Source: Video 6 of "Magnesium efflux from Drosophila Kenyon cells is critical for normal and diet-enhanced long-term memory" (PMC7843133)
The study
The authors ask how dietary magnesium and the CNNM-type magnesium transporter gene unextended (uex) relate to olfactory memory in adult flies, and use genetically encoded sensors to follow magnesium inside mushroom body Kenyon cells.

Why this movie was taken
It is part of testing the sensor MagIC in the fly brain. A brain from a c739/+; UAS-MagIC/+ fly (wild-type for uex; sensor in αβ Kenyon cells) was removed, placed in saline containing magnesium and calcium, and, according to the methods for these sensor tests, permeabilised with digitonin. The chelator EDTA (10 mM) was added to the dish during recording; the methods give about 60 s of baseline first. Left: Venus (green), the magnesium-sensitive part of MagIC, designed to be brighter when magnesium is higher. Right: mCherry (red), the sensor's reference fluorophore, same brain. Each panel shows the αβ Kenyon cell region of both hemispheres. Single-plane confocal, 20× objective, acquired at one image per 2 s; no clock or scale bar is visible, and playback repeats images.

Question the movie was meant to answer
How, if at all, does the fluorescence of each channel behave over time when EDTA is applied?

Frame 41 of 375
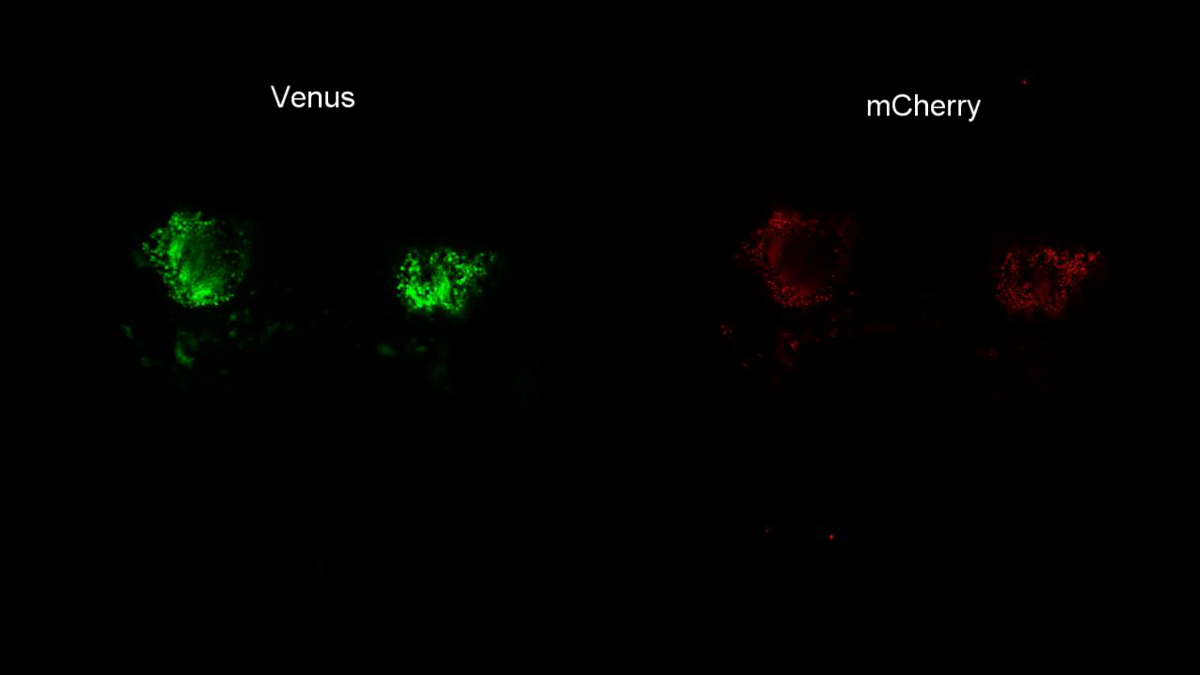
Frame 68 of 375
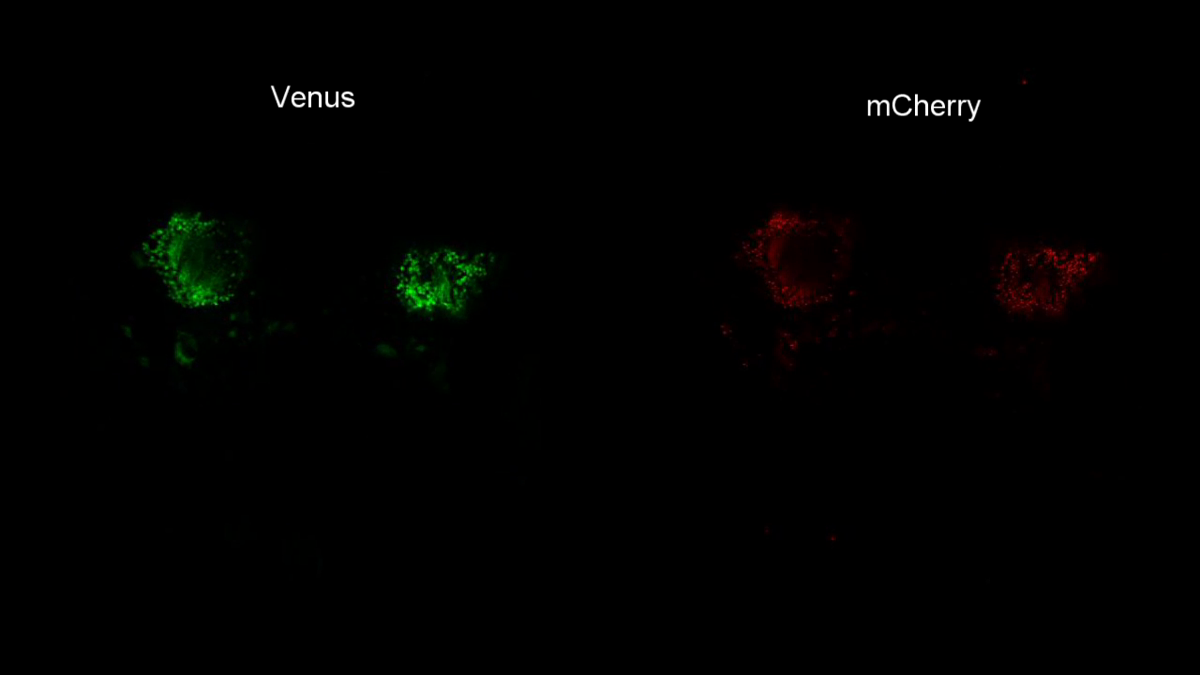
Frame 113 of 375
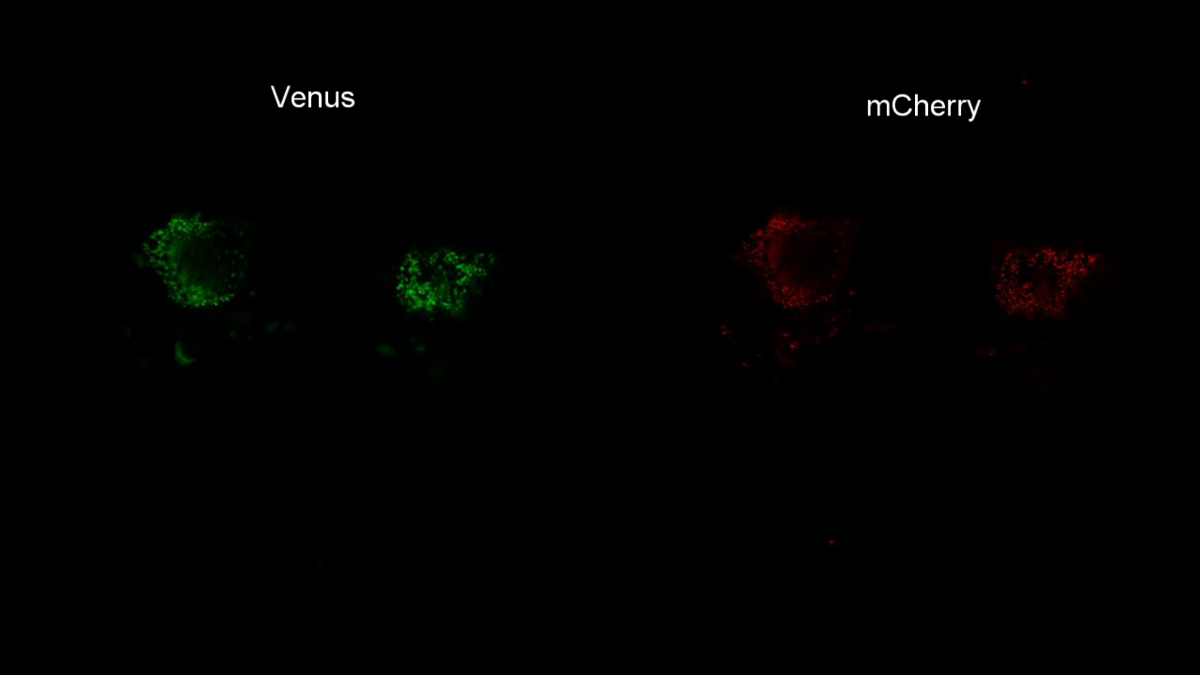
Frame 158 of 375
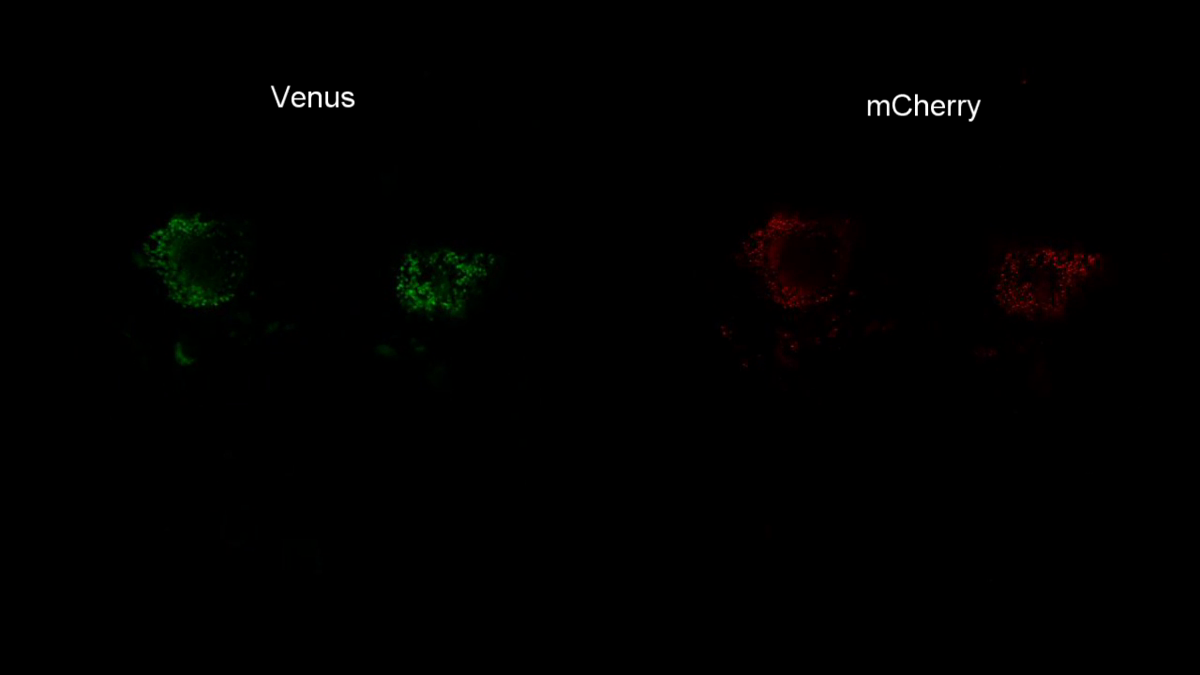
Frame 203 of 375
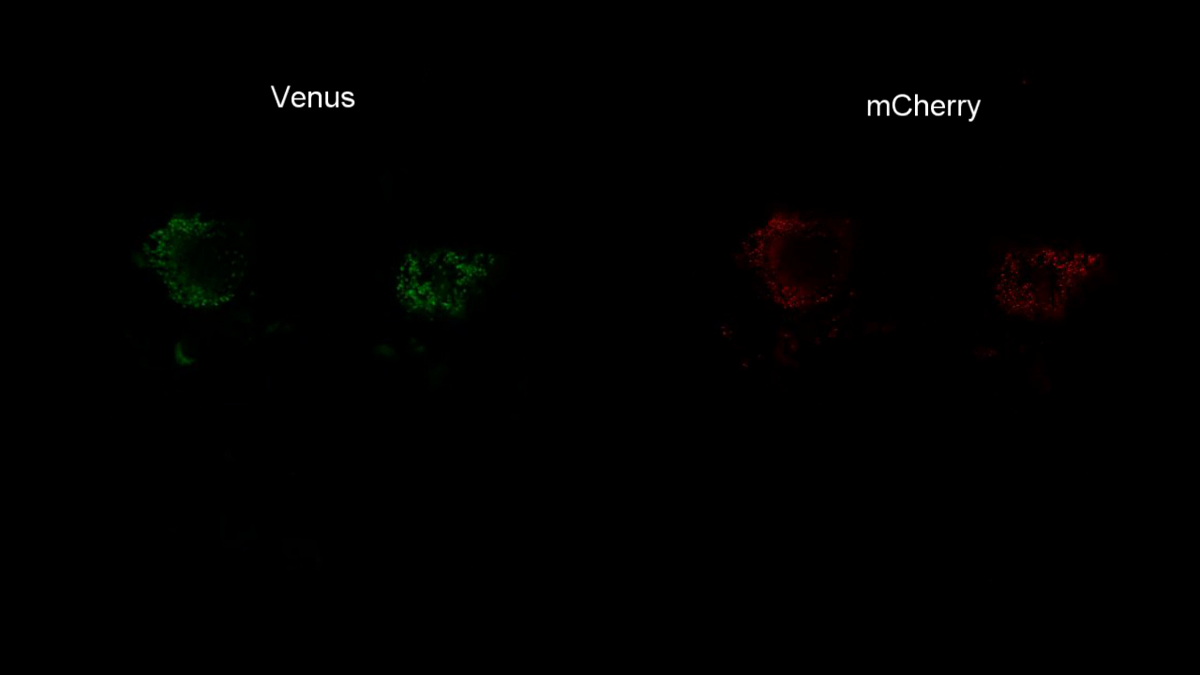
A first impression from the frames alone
The mCherry reference may report a granular pool that is different from the soluble sensor pool reported by Venus. Seen: at baseline Venus fills somata and the streaked neuropil, while mCherry is granular, soma-weighted and weak in neuropil. After EDTA the neuropil's mCherry falls early alongside Venus, whereas soma granules lose less than a tenth by frame 68. Established: mCherry resists acid quenching and degradation and can accumulate in lysosomes, and digitonin can release soluble cytosolic proteins. Inference: if much of the mCherry sits in enclosed granules, soluble sensor could leak from cells while the granules keep mCherry bright. The ratio would then fall without equal magnesium loss. Spill or energy transfer from Venus could also explain the neuropil mCherry loss, so this is an alternative and not a conclusion. It matters because a stable soma mCherry signal has been the main argument against sensor loss.

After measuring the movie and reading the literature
Red reference dims where green dims most
In one fly brain given a magnesium chelator, the red 'reference' colour of the sensor dimmed most where the green colour dimmed most, and bright red granules kept their colour no better than their surroundings, so the movie does not support a protected red pool; green signal entering the red measurement is the likeliest, but untested, cause.

The tests that would settle the cause (Venus-only brain, digitonin alone, magnesium add-back, lysosome marker, raw stacks) cannot be run here. What follows rests on one EDTA movie, one brain, two calyx regions.

MagIC joins a magnesium-sensitive green protein to a red reference. If red is steady while green falls, the fall is read as magnesium leaving. The first reader saw that red is not steady everywhere and proposed that it sits partly in enclosed granules while soluble sensor leaks out.

The regional difference is real in both calyx regions. By frame 68 neuropil has lost 32-35% of its mCherry, the cell-body areas 12-14%, after a short, nearly flat baseline. Panels align and drift is at most a pixel.

The granule idea is not supported. Granules keep red no better than the soma area between them at frame 68, and worse by frame 361, on both sides. Venus has spots of the same size, and 46 of 94 red peaks have a Venus neighbour, against about a fifth by chance; the other half do not, so some heterogeneity remains. Red-rich spots appear stabler (0.93 vs 0.75), but the gap closes when a fixed fraction of the Venus change is removed.

That fraction, about 0.12-0.13 in display units, also accounts for the early regional difference: 69 of 89 image tiles are better predicted with it than by uniform bleaching, and each side predicts the other's neuropil within about 5-7%. Spectral spill or energy transfer from Venus would do this. So would loss of soluble sensor. When magnesium is added (Video 5), red rises in all three neurite or calyx-interior boxes measured, which loss cannot do; but that movie drifts and its coefficient is unstable. In Video 7 the plotted red trace has a small Venus-shaped part.

Three results go against spill. In Figure 8D/E Venus differs strongly between calyces while mCherry hardly does. After frame 113 red loss follows fractional Venus loss better than absolute loss (rho 0.75 vs 0.63, then 0.75 vs 0.52). The coefficient declines and neuropil loses extra red. I therefore give spill about 50% as main cause of the early difference, and EDTA-triggered loss of soluble sensor about 22%.

The paper already states a weak mCherry decrease for this movie, and bleed-through is a known biosensor problem. What remains is a caution: mCherry in this recording should not be taken as a region-independent reference.

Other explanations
1. Soluble sensor lost from neuropil after EDTA, no protected granules. For: fixed-ratio loss gives the same linear law; later data and the small spill in Fig 8E favour it. Against: mCherry flat just before EDTA despite 6 min of digitonin; cannot explain the Video 5 rise. EGTA changes the ratio little (Fig 8B), but a ratio would miss equal loss of both colours, so this is weak. About 22%.
2. Protected mCherry granules plus leaking soluble sensor (the finding). For: wide M:V spread; about half of red peaks lack a close Venus peak; red-rich spots keep more before correction. Against: spots are no better than the area between them in 2 of 2 sides; advantage goes on correction. About 7%.
3. Focus shift or swelling. For: Video 5 drifts and brightens in ways both channels share. Against: Video 6 drift 1 px or less and soma sharpness rises (0.285 to 0.344); neuropil depth itself was not testable in one plane. About 13%.
4. Faster bleaching in neuropil, display floor or compression. Against: starts with EDTA; 2-5% of neuropil mCherry pixels at floor at frame 68. For: 13-15% at floor by frame 361, so late losses are overstated. About 8%.

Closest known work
Nearest opened: PMC5688180 (bleed-through passages): spectral bleed-through is a known difficulty in fluorescent-protein biosensors and needs controls or spectral unmixing. Same: Venus-type spill is the ordinary explanation. Differs: FRET sensors, not MagIC. PMC5404835 (RINS1, one passage): green fluorophore is released while mCherry stays trapped in granules; same split as the finding proposes, but a secreted, processed proinsulin reporter in beta cells. PMC3931630: mCherry stays bright in lysosomes and can be cleaved from its partner; makes the finding possible, does not show it here. Openings only: PMC10085801 (red proteins cleaved and accumulating in worm lysosomes), PMC12418099 (digitonin removes cytosolic proteins). Koldenkova 2015 (original MagIC) was not found and not read. Left as new: only that mCherry in this one MagIC/EDTA movie is regionally non-constant; not a new phenomenon.

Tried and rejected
MCherry-only granules: not supported, though only 46 of 94 red peaks are matched by a Venus peak. Uniform bleaching: worse than bleaching plus Venus term (R2 0.939 vs 0.966, frame 68; residual sum of squares ratio 0.25). Spill as the sole cause throughout: rejected, because k falls and fractional loss fits better late. Similar spill coefficient in Videos 5 and 6: one hand calculation suggested it, but tile fits give Video 5 k from 0.37 to 1.04, so I dropped that argument. Drift, saturation, floor and soma sharpness checked. First spot test gave undefined values and was redone. Scripts in checks failed and a check returned nothing; all were rerun. Display gains are unknown, so k is not a physical coefficient.

